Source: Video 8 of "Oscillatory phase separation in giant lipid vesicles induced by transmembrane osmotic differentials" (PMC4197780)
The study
The authors make cell-free giant unilamellar vesicles (GUVs) from lipid mixtures that can, depending on conditions, be uniform or separate into co-existing liquid phases. They load them with an osmolyte, dilute them into a more dilute bath, and film the membranes by fluorescence microscopy.

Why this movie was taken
Most of the study uses simple vesicles; here the sample has larger 'mother' vesicles enclosing smaller 'daughter' vesicles, whose internal osmolyte concentrations may differ. Membranes are POPC:sphingomyelin:cholesterol (2:2:1) with 0.5 mol% sphingomyelin-Atto647N, a fluorescent lipid shown in green pseudo-colour; the paper does not state which phase this dye prefers. The vesicles contain 1 M sucrose and were diluted in MilliQ water at 25°C; filming follows the start of the osmotic differential. Single panel, wide-field time-lapse. The printed clock runs from 00:00 to 03:15 (read as min:s); 337 frames, so about 0.6 s apart if evenly spaced. Scale bar 10 µm.

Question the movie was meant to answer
How do the shape, arrangement and membrane fluorescence pattern of mother and daughter vesicles behave over time under an osmotic differential?

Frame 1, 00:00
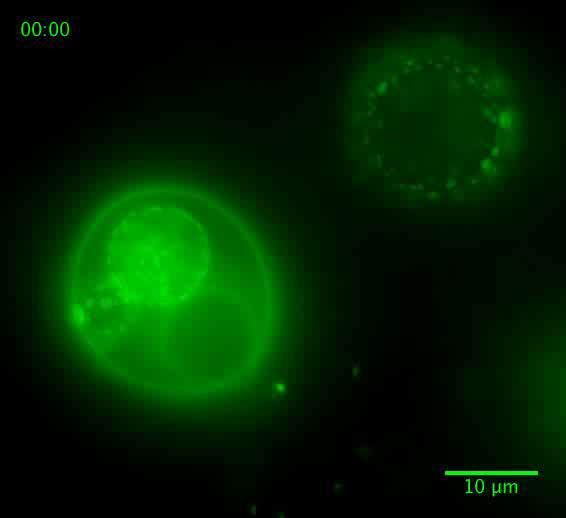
The system is a set of nested, cell-free lipid compartments driven by osmosis. Each membrane passes water readily but holds back sucrose, so in dilute medium water should enter the 1 M sucrose lumen, swell the vesicle and stretch its bilayer. In other GUV work, a bilayer stretched to its limit opens a brief pore, expels some solution and reseals, leaving it relaxed until water entry tenses it again; tension can also switch mixtures of POPC, sphingomyelin and cholesterol from one uniform liquid to coexisting liquid-ordered and liquid-disordered phases (PMC10859933). Nesting adds a twist: a daughter feels the mother's lumen rather than the bath, so its osmotic load should depend on how far that lumen has been diluted. The experiment asks whether the membranes respond together or separately.

At the start, the mother is slightly oval, about 23 by 21 µm, with a nearly even Atto647N-lipid contour and no resolvable domains. The oval outline suggests that she is not yet fully turgid, unless crowded inner vesicles deform her. Inside, a brighter daughter of about 11 µm carries a finely speckled membrane, a smaller daughter against the mother's wall bears coarser spots, and a fainter, smooth outline suggests a third. A separate vesicle nearby is also studded with puncta. The specks are probably small phase domains, but attached lipid aggregates or tiny vesicles remain possible, and one frame cannot reveal tension or pore opening.

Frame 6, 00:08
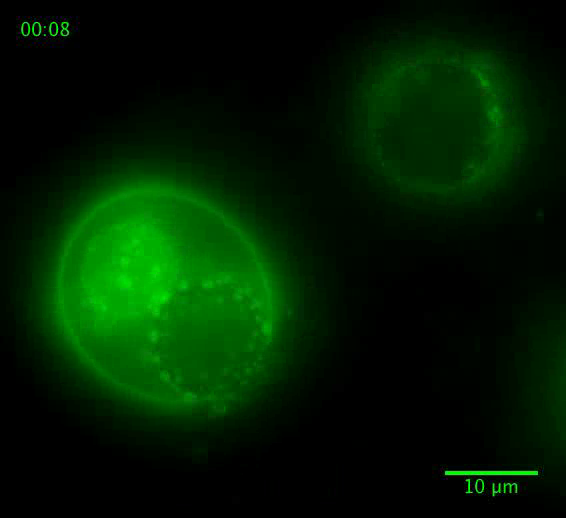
The third daughter, smooth until about 00:05, phase-separates: by 00:07 fine Atto647N-rich specks dot its whole circumference, and by 00:08 they are fewer and coarser. Such near-synchronous onset suggests the entire bilayer crossed a phase boundary, with domains then merging to reduce their boundary length; this makes the earlier alternative of attached debris unlikely here. Rising osmotic tension is a plausible trigger, although the daughter's diameter of about 12 µm does not change measurably.

The mother keeps an even contour throughout, so membranes made from the same mix are in different states at the same moment, as expected if each responds to its own osmotic load. Its diameter grows roughly 5%, consistent with water entry, though focus may contribute. In the brighter daughter, specks have coarsened into fewer, larger patches. The neighbouring vesicle's puncta fade, partly return and fade again; remixing is possible, but a focus change cannot be excluded. No pore is resolved.

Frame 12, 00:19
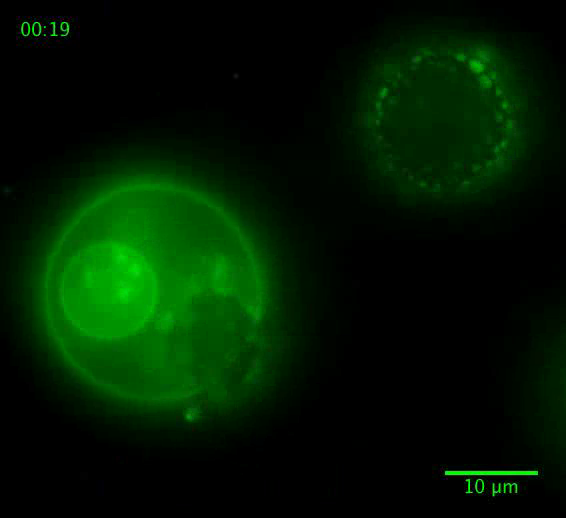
The third daughter completes a full mixing cycle: its Atto647N-rich domains vanish between 00:08 and 00:10, the membrane stays smooth at 00:12, fine domains return around its circumference by 00:14, and they coarsen through 00:17. Phase separation here is therefore reversible. The likely sequence is that swelling tenses the bilayer and favours demixing, a brief pore then vents sucrose and water, the relaxed lipids remix, and continued water entry restores tension. No pore or clear accompanying size change is resolved. By 00:19 its domains are blurred, probably by defocus, so a second remixing cannot be claimed.

The mother meanwhile rounds up: her outline, about 15% longer than wide near 00:08, is almost circular by 00:19 at about 23 µm across, as expected if water entry uses up her slack membrane. She nevertheless stays uniform, so becoming turgid has not been enough to demix her visibly.

The neighbouring vesicle regains puncta by 00:12, loses most at 00:14, then rebuilds them by 00:19. Because it is spotted while the daughter is smooth, shared focus drift becomes a poorer explanation, and each compartment seems to keep its own rhythm. The brighter daughter retains a few large patches, while a crescent on a small inner vesicle probably marks a well-coarsened domain.

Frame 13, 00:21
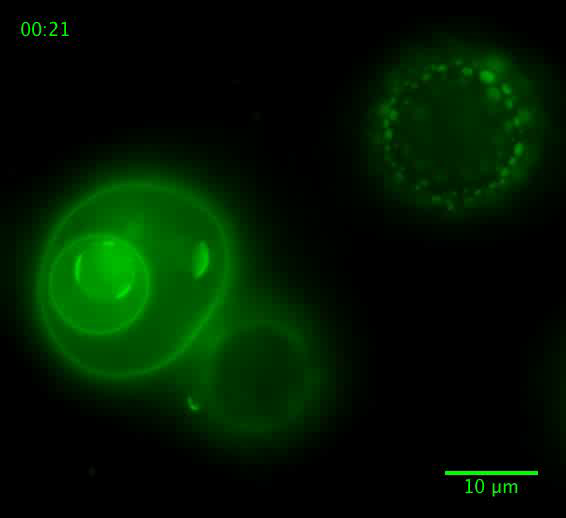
The mother has apparently ruptured, expelled her third daughter and resealed, the clearest sign so far of membrane failure under osmotic stress. At 00:19 the mother's contour was interrupted where the daughter straddled it; by 00:21 the daughter, about 11–12 µm across in this section, lies outside behind a continuous wall. The opening itself fell between frames. The mother, nearly circular before, is now oval, about 22 by 19 µm, and her mean diameter falls from 23 to about 20.5 µm, so she has gone slack and tension has probably dropped. Her apparent volume falls by roughly 30%, about twice that of a 12-µm daughter, so sucrose solution probably escaped too, unless the daughter is larger than this section shows. So large an apparent area loss suggests some membrane left as well, perhaps wrapped around the daughter, though focus may contribute. The daughter now meets the dilute bath directly and should face a steeper gradient. Its outline looks smooth, but defocus prevents calling it remixed.

Sharper arcs trace a roughly 6 µm vesicle inside the brighter daughter, so the large patches I assigned to that daughter probably belong to this granddaughter. Meanwhile, the neighbouring vesicle stays phase-separated, its domains somewhat coarser.

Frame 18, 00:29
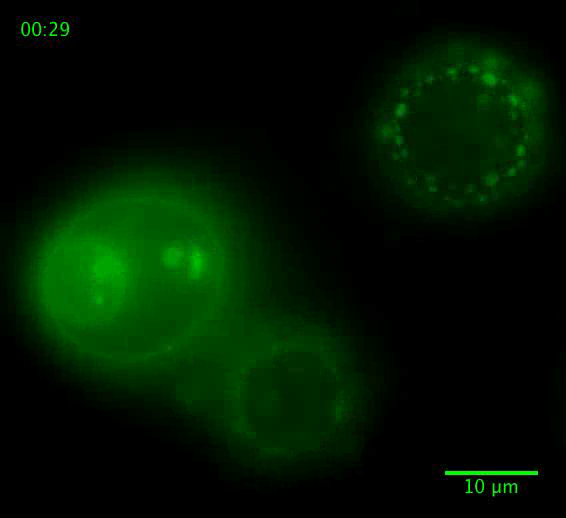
The expelled daughter keeps cycling in the bath. Fine Atto647N-rich domains dot its contour at 00:22, coarsen through 00:28, then largely vanish by 00:29, with its section unchanged at about 11–12 µm. Fresh, fine domains suggest that it really had remixed at 00:21, since refocusing should have revealed coarse ones. Domain onsets near 00:07, 00:14 and 00:22 are spaced about 7–8 s apart, so expulsion has not clearly quickened the rhythm as my steeper-gradient idea predicted. The mother's lumen may already have been dilute relative to the daughter's.

The neighbouring vesicle runs out of step: its domains mostly disappear at 00:24 while the daughter is spotted, then reform and coarsen by 00:29 as the daughter smooths. That opposition argues against shared focus or temperature changes and favours separate cycles of swelling, venting and resealing, though no pore is resolved.

The mother stays uniform and slack: her outline remains about 15–20% longer than wide, which defocus alone would not produce. Her visible contour narrows further, to about 18 µm, but her blurred outer edge shrinks little after 00:22, so much of this later narrowing is probably an off-equator section. A small inner vesicle keeps its crescent-shaped domain; defocus makes the granddaughter's changing patches unreliable.

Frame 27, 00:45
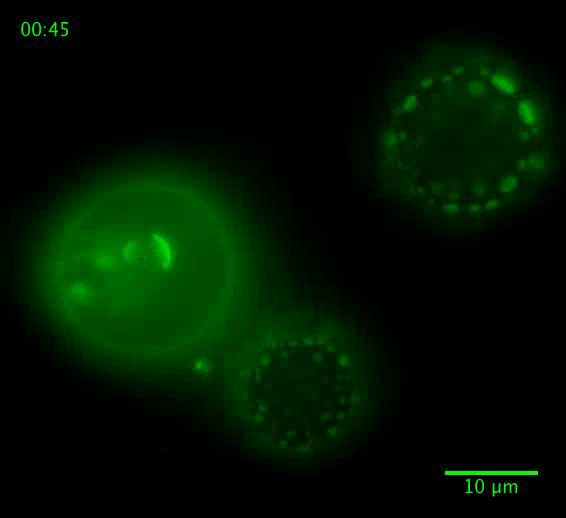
The expelled daughter completes another demixing–remixing cycle and begins a new one, but more slowly. Its smooth membrane at 00:31 has fine domains by 00:33, they coarsen by 00:38, then vanish by 00:40, and fine ones return by 00:43. Onsets are now roughly 10 s apart rather than 7–8 s, as expected if each venting removes sucrose and weakens the drive for water entry. A dark notch in its contour at 00:40, just as the domains disappear, could be a brief pore, though one frame cannot establish this.

The mother, still uniform, slowly rounds up: her outline goes from about 14% longer than wide at 00:31 to about 5% by 00:45. This fits water entry refilling a slack vesicle after the rupture, and a low-tension membrane that has no reason to demix.

The neighbouring vesicle seems to remix only partly: its puncta smear into arcs at 00:35, fine specks return beside large patches by 00:38, and both coarsen. Inside the mother, the brighter daughter's patches fade at 00:31, reappear as many specks by 00:35 and merge. Their spread suggests that they lie on this daughter, so my reassignment to the granddaughter was probably wrong. The small vesicle's crescent persists, showing no cycle.

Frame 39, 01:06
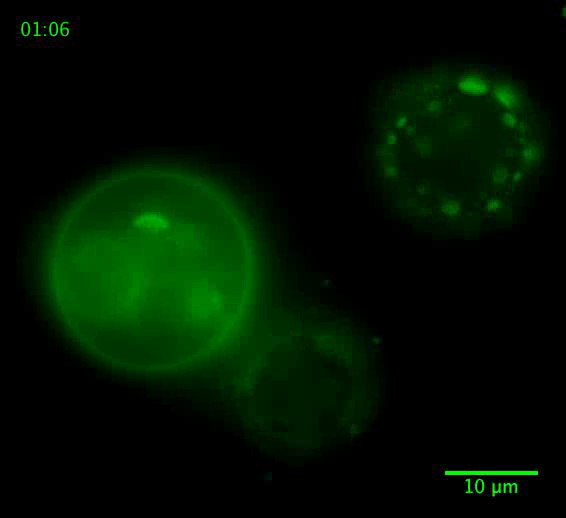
The expelled daughter keeps cycling, still slowing: its domains coarsen by 00:49, it is smooth at 00:52, fine Atto647N-rich domains return by 00:56 and coarsen through 01:03, and it is smooth again by 01:06. Remixings have gone from about 8 s apart to roughly 11–14 s, supporting the idea that each presumed venting leaves less sucrose to draw water in. No pore is resolved.

The mother finishes rounding up and re-expands: her contour widens from about 18 to 21 µm and becomes circular by about 01:00. Her sharper rim shows that refocusing accounts for part of this, but her outer edge also grows slightly while the other vesicles' sections stay the same, so she is probably still taking in water. Her membrane stays uniform.

The neighbouring vesicle again remixes incompletely, its domains smearing at 00:49 and 01:03, with specks reappearing by 00:52 and 01:06 beside large patches that survive. Perhaps its domains grow too large to dissolve before tension returns. Its smears are now about 14 s apart, against 10–11 s near 00:30, so it slows too.

Within the mother, the brighter daughter's patches give way to a faint, smooth ring by 00:56–00:59, probably remixing, although defocus obscures its later state. The small vesicle's crescent persists but turns, suggesting rotation or domain drift without remixing.

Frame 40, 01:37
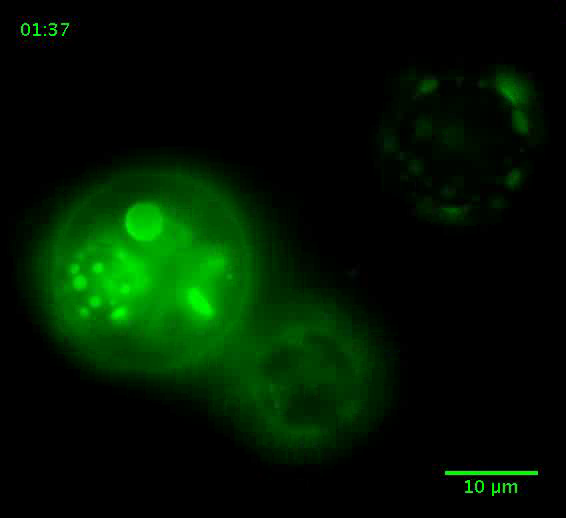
Inside the mother, several membranes are now clearly phase-separated, while her own contour, still about 21 µm across, shows no domains. The brighter daughter carries roughly ten rounded, Atto647N-rich domains where only a diffuse glow was visible at 01:06. It has probably demixed again after the apparent remixing near 00:56, but focus and brightness both changed during the 31 s without frames, so existing domains may simply have come into view. Their round edges fit liquid domains shaped by line tension. An elongated patch opposite is probably a domain seen obliquely; which inner vesicle owns it is unclear.

The small vesicle's crescent has become a disc about 4 µm wide, matching the crescent's length. This fits one coarsened domain turned face-on, though whole-vesicle remixing is possible.

The neighbouring vesicle keeps large patches, consistent with incomplete remixing. The expelled daughter looks mottled, with broad dark areas, much as it did while remixing at 00:40 and 01:04, so it may be near the end of a demixed phase, though defocus leaves this open. The gap is longer than two of its recent cycles, so neither its rhythm nor any cycle of the mother can be followed across it.

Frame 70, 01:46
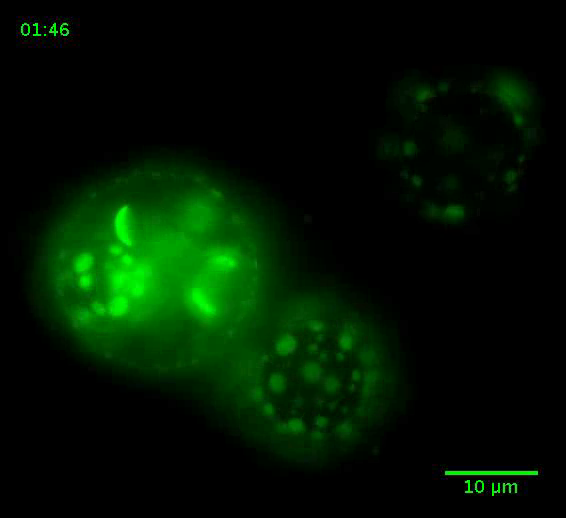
The mother's membrane now phase-separates for the first time in this record: her contour is even through 01:43, then fine specks appear at 01:45 and dot much of it by 01:46, with no measurable change in diameter. Specks spread around the rim suggest that the whole bilayer crossed the phase boundary, probably as continued water entry rebuilt tension after the expulsion. She showed no domains before that rupture, however, so tension may not be the only control, or earlier domains were too small to resolve.

The expelled daughter, hazy at 01:37, shows fresh fine domains by 01:38 that merge into fewer, larger ones through 01:46, so it is still cycling. The neighbouring vesicle smears at 01:41 and regains specks by 01:43 beside surviving patches, another partial remixing.

The small vesicle's disc narrows steadily into a crescent, supporting one persistent domain turning edge-on and arguing against whole-vesicle remixing. The brighter daughter's domains stay separated and coarsen.

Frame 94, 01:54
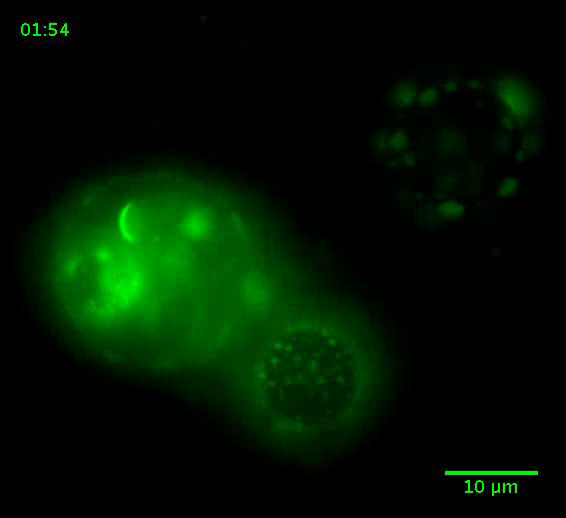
The mother appears to have lost a second inner vesicle as her own membrane remixed. At 01:53 two sharp Atto647N-rich arcs sit on one vesicle about 6 µm across, against her wall, resolving who owned the elongated patches. Within about a third of a second, by 01:54, both are gone, leaving a faint glow at her edge, while the small vesicle's crescent stays sharp. Her specks, which had coarsened into short arcs, thin to a few faint streaks at the same moment, and her contour narrows by about 2%, from 21.3 to 20.8 µm. Loss of a vesicle, remixing and slight shrinkage together fit venting through a pore large enough to pass it. The pore and exit are unseen, however, and the size change is small enough for focus to contribute, so movement out of focus remains possible.

The expelled daughter's domains smear at 01:49–01:50, its membrane is smooth by 01:52, and fine domains return by 01:54. Onsets are now about 16 s apart, strengthening the case for a weakening osmotic drive. The brighter daughter's domains also dissolve into a diffuse glow, probably remixing, with hints of fine specks by 01:54. Meanwhile, the neighbouring vesicle's domains persist and coarsen, arguing against a shared trigger.

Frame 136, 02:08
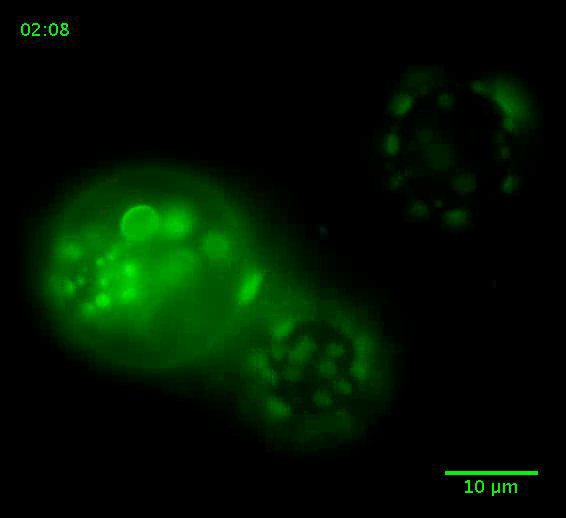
The expelled daughter spends this interval in one long demixed phase. Its fine Atto647N-rich domains merge into about fifteen rounded ones by 02:06, then look larger and smeared at 02:08, as they did before earlier remixings. These domains have lasted 14 s, against about 11–12 s last cycle, as expected if a depleted sucrose load takes longer to rebuild lytic tension.

The brighter daughter's specks likewise grow into distinct round domains, confirming that it demixed again. The mother loses her last faint streaks by about 01:56 and keeps an even contour, and her diameter recovers to about 21 µm, so she is probably mixed and refilling. The small vesicle's crescent broadens to a disc by 02:04, again fitting a single domain turning face-on.

A bright patch sharpens where I inferred a second expulsion, centred on or slightly beyond the mother's contour in this focal plane. That fits an expelled vesicle docked on her outer wall, although a vesicle that never left, seen above or below her rim, is not excluded. The neighbouring vesicle's domains dim near 02:00, then sharpen and coarsen, probably another partial remixing, though focus may contribute.

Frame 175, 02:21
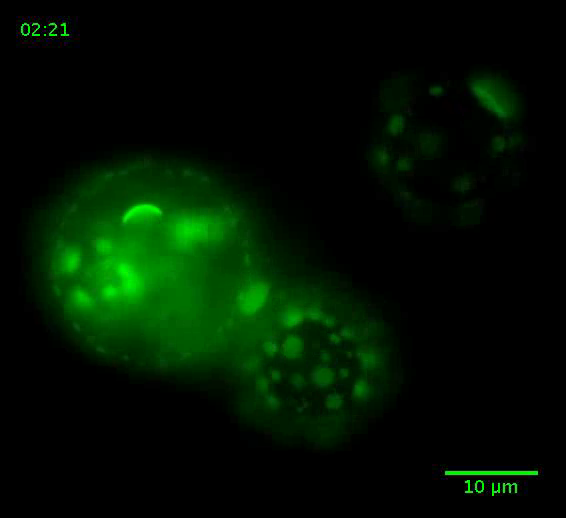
The mother demixes a second time, so her earlier remixing near 01:54 now looks like part of a repeating cycle. Her contour is even through 02:14, faint Atto647N-rich specks appear at 02:17, and by 02:21 they dot most of her rim at an unchanged diameter of about 21 µm. This onset comes about 32 s after her first. A larger vesicle should take longer to stretch under a similar osmotic load, because water entry scales with area but must fill a volume, although her sucrose load is unknown.

The expelled daughter remixes by 02:10, regains fine domains at 02:12, and coarsens them through 02:21. Its onsets are now about 18 s apart, so it is still slowing. The neighbouring vesicle goes through another partial remixing: its domains smear at 02:18–02:19 and small specks are back on its rim by 02:21, while its largest patch survives. That comes about 19 s after its previous dimming.

The mother's speckled rim also shows that the bright patch lies just outside her, which supports a second expulsion with the vesicle docked at her wall. The small vesicle's domain turns edge-on again, while the brighter daughter's domains merge into larger patches.

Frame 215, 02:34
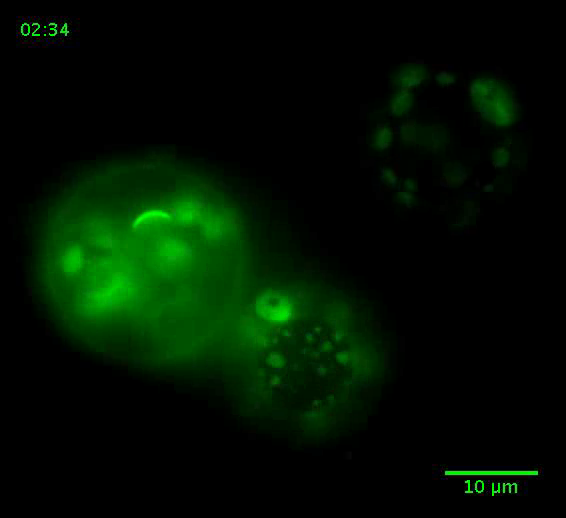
The mother completes her second cycle: most Atto647N-rich specks have gone from her rim by 02:23 and her contour is even by 02:25. Her diameter dips by about 2%, from 21.1 µm near 02:17 to 20.6 µm at 02:26, then recovers to 21.0 µm by 02:34, as a vesicle that vents and refills would, though so small a change needs caution. This demixed phase lasted about 7 s, against roughly 10 s for her first.

The expelled daughter's domains merge into fewer, larger ones through 02:28, smear at 02:30 and largely dissolve by 02:32; fine domains return by 02:34. Onsets are now about 21 s apart, so its drive is still weakening. The brighter daughter also merges its domains, then smears most of them by 02:34, probably the start of remixing after some 40 s demixed.

The patch outside the mother moves beside the expelled daughter and seems to join one of its domains, so it may lie on that membrane. Yet it stays bright and compact while every other domain there dissolves, which a separate, docked vesicle explains better. By 02:34 it holds a dark hole, and the neighbour's large patch holds dark specks. Probably each patch absorbed lipid of the other phase during partial remixing, then shed it as domains when demixing resumed. The small vesicle's crescent persists.

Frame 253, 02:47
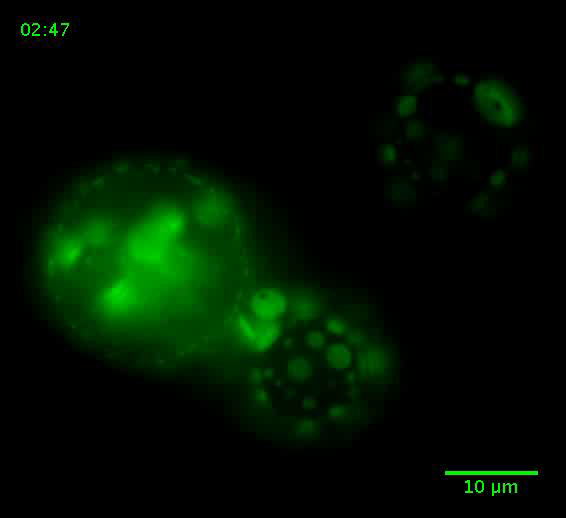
The mother demixes a third time: her contour is even through 02:41, faint Atto647N-rich specks appear by 02:45, and by 02:47 they have coarsened around much of her rim at little changed diameter. This onset follows the last by about 28 s, against 32 s before, so she shows no slowing like the expelled daughter's. Probably each venting removes a smaller fraction of her larger sucrose store.

The expelled daughter stays demixed for at least 13 s, its fine domains merging into fewer round ones, the largest about 2.5 µm wide. The neighbour smears at 02:41, gains small specks at 02:43 and coarsens, another likely partial remixing, now about 23 s after the last; its large patch ends with a single dark hole, as expected if dark-phase inclusions merge.

Two patches, brighter than the daughter's domains, now lie at its contact with the mother. They again suggest a docked, expelled vesicle, though large surviving domains of the daughter remain possible. The small vesicle's crescent fades by 02:41; rotation, defocus or remixing could each explain it, and blur hides whether the brighter daughter remixed.

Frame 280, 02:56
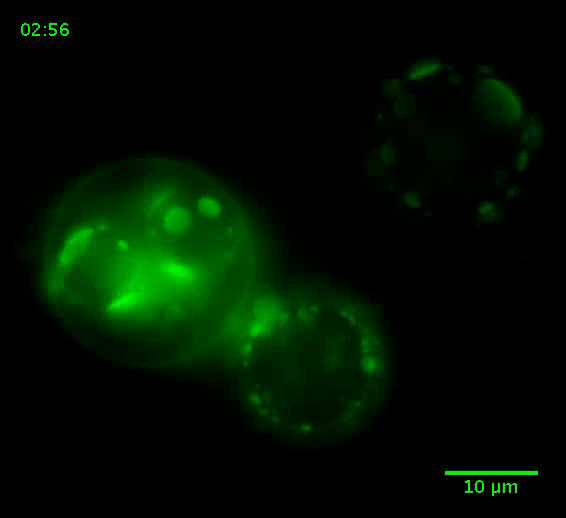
The mother finishes a third demixing cycle: the Atto647N-rich specks on her rim thin by 02:50, and her contour is even by 02:53, still about 21–22 µm across. The rim stays visible, so remixing after an unseen venting event explains this better than defocus.

The expelled daughter's domains smear at 02:51, largely dissolve by 02:53–02:54, and fine ones return by 02:56. Onsets are about 22 s apart, hardly longer than the last 21 s, so slowing has nearly stopped, perhaps because each venting now removes little sucrose. The round patch at its contact with the mother persists through 02:54, favouring a separate docked vesicle, though a large domain surviving partial remixing is possible.

Inside the mother, patches on one vesicle against her wall spread into an arc by 02:53 that turns beaded by 02:56, perhaps partial remixing, while two nearby round domains persist. Streaks sharpening deeper inside suggest earlier blur, but their owner is unclear. The neighbour stays demixed; its large patch loses its dark hole, which probably merged with the surrounding phase at the patch edge.

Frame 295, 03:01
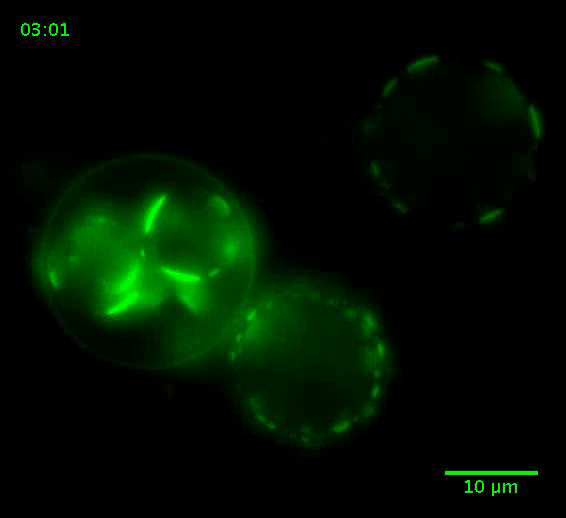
No membrane clearly changes phase over these five seconds; instead, a focus shift toward the vesicles' equators gives a clearer view of who owns which domain. The mother's contour sharpens and stays even, strengthening the case that she had remixed and is now relaxed. Inside her, Atto647N-rich streaks, small specks and one remaining round patch lie around the outline of one daughter roughly 9 µm across, so the deeper streaks are probably her coarsened domains seen edge-on while one disc blurs away. Other streaks and an arc at the wall suggest a second demixed daughter. Its large patch also fades, but defocus explains that as well as remixing.

The expelled daughter remains demixed, with no clear net coarsening. Its contour now spans about 16 µm, so my 11 µm values probably reflected off-equator sections and cannot exclude swelling. The patch at its contact with the mother dims to a glow within this contour, weakening the docked-vesicle reading. The neighbour's domains turn into sharp rim arcs, with no sign of remixing.

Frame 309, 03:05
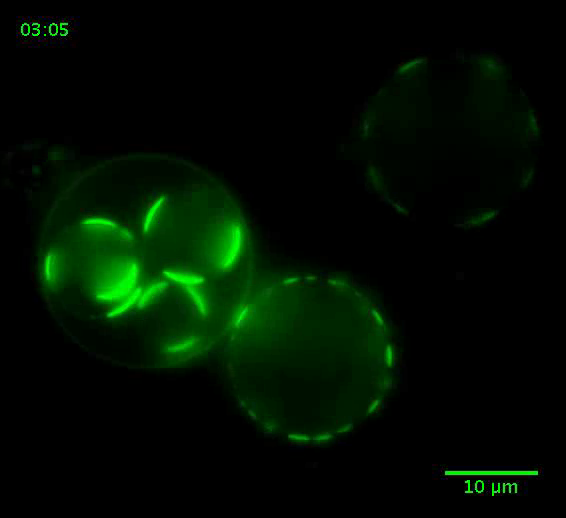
The expelled daughter moves from many fine domains to fewer, longer ones, the coarsening phase of the cycle that began near 02:56. Her rim, about 17 µm across by 03:05, carries numerous small Atto647N-rich specks at 03:01 and about a dozen smooth arcs by 03:05, as expected if domains collide and fuse to shorten their boundaries. Focus nearing her equator sharpens the arcs but probably does not account for their lengthening. Near her contact with the mother, a bright arc now follows her own rim, with a blurred glow beside it. The patch seen there earlier may therefore be a large domain of hers; but it outlived several of her remixings, and the glow could be a docked vesicle out of focus, so its owner stays unsettled. The second expulsion then rests mainly on the vesicle that disappeared near 01:54.

Inside the evenly mixed mother, arcs now outline three daughters, two about 10 µm and one about 7 µm across, rather than the two I inferred. Each holds a few large domains, suggesting prolonged demixing, perhaps because her sucrose-containing lumen softens their osmotic load and slows venting. The neighbour's arcs dim and smear slightly, through defocus or the start of partial remixing.

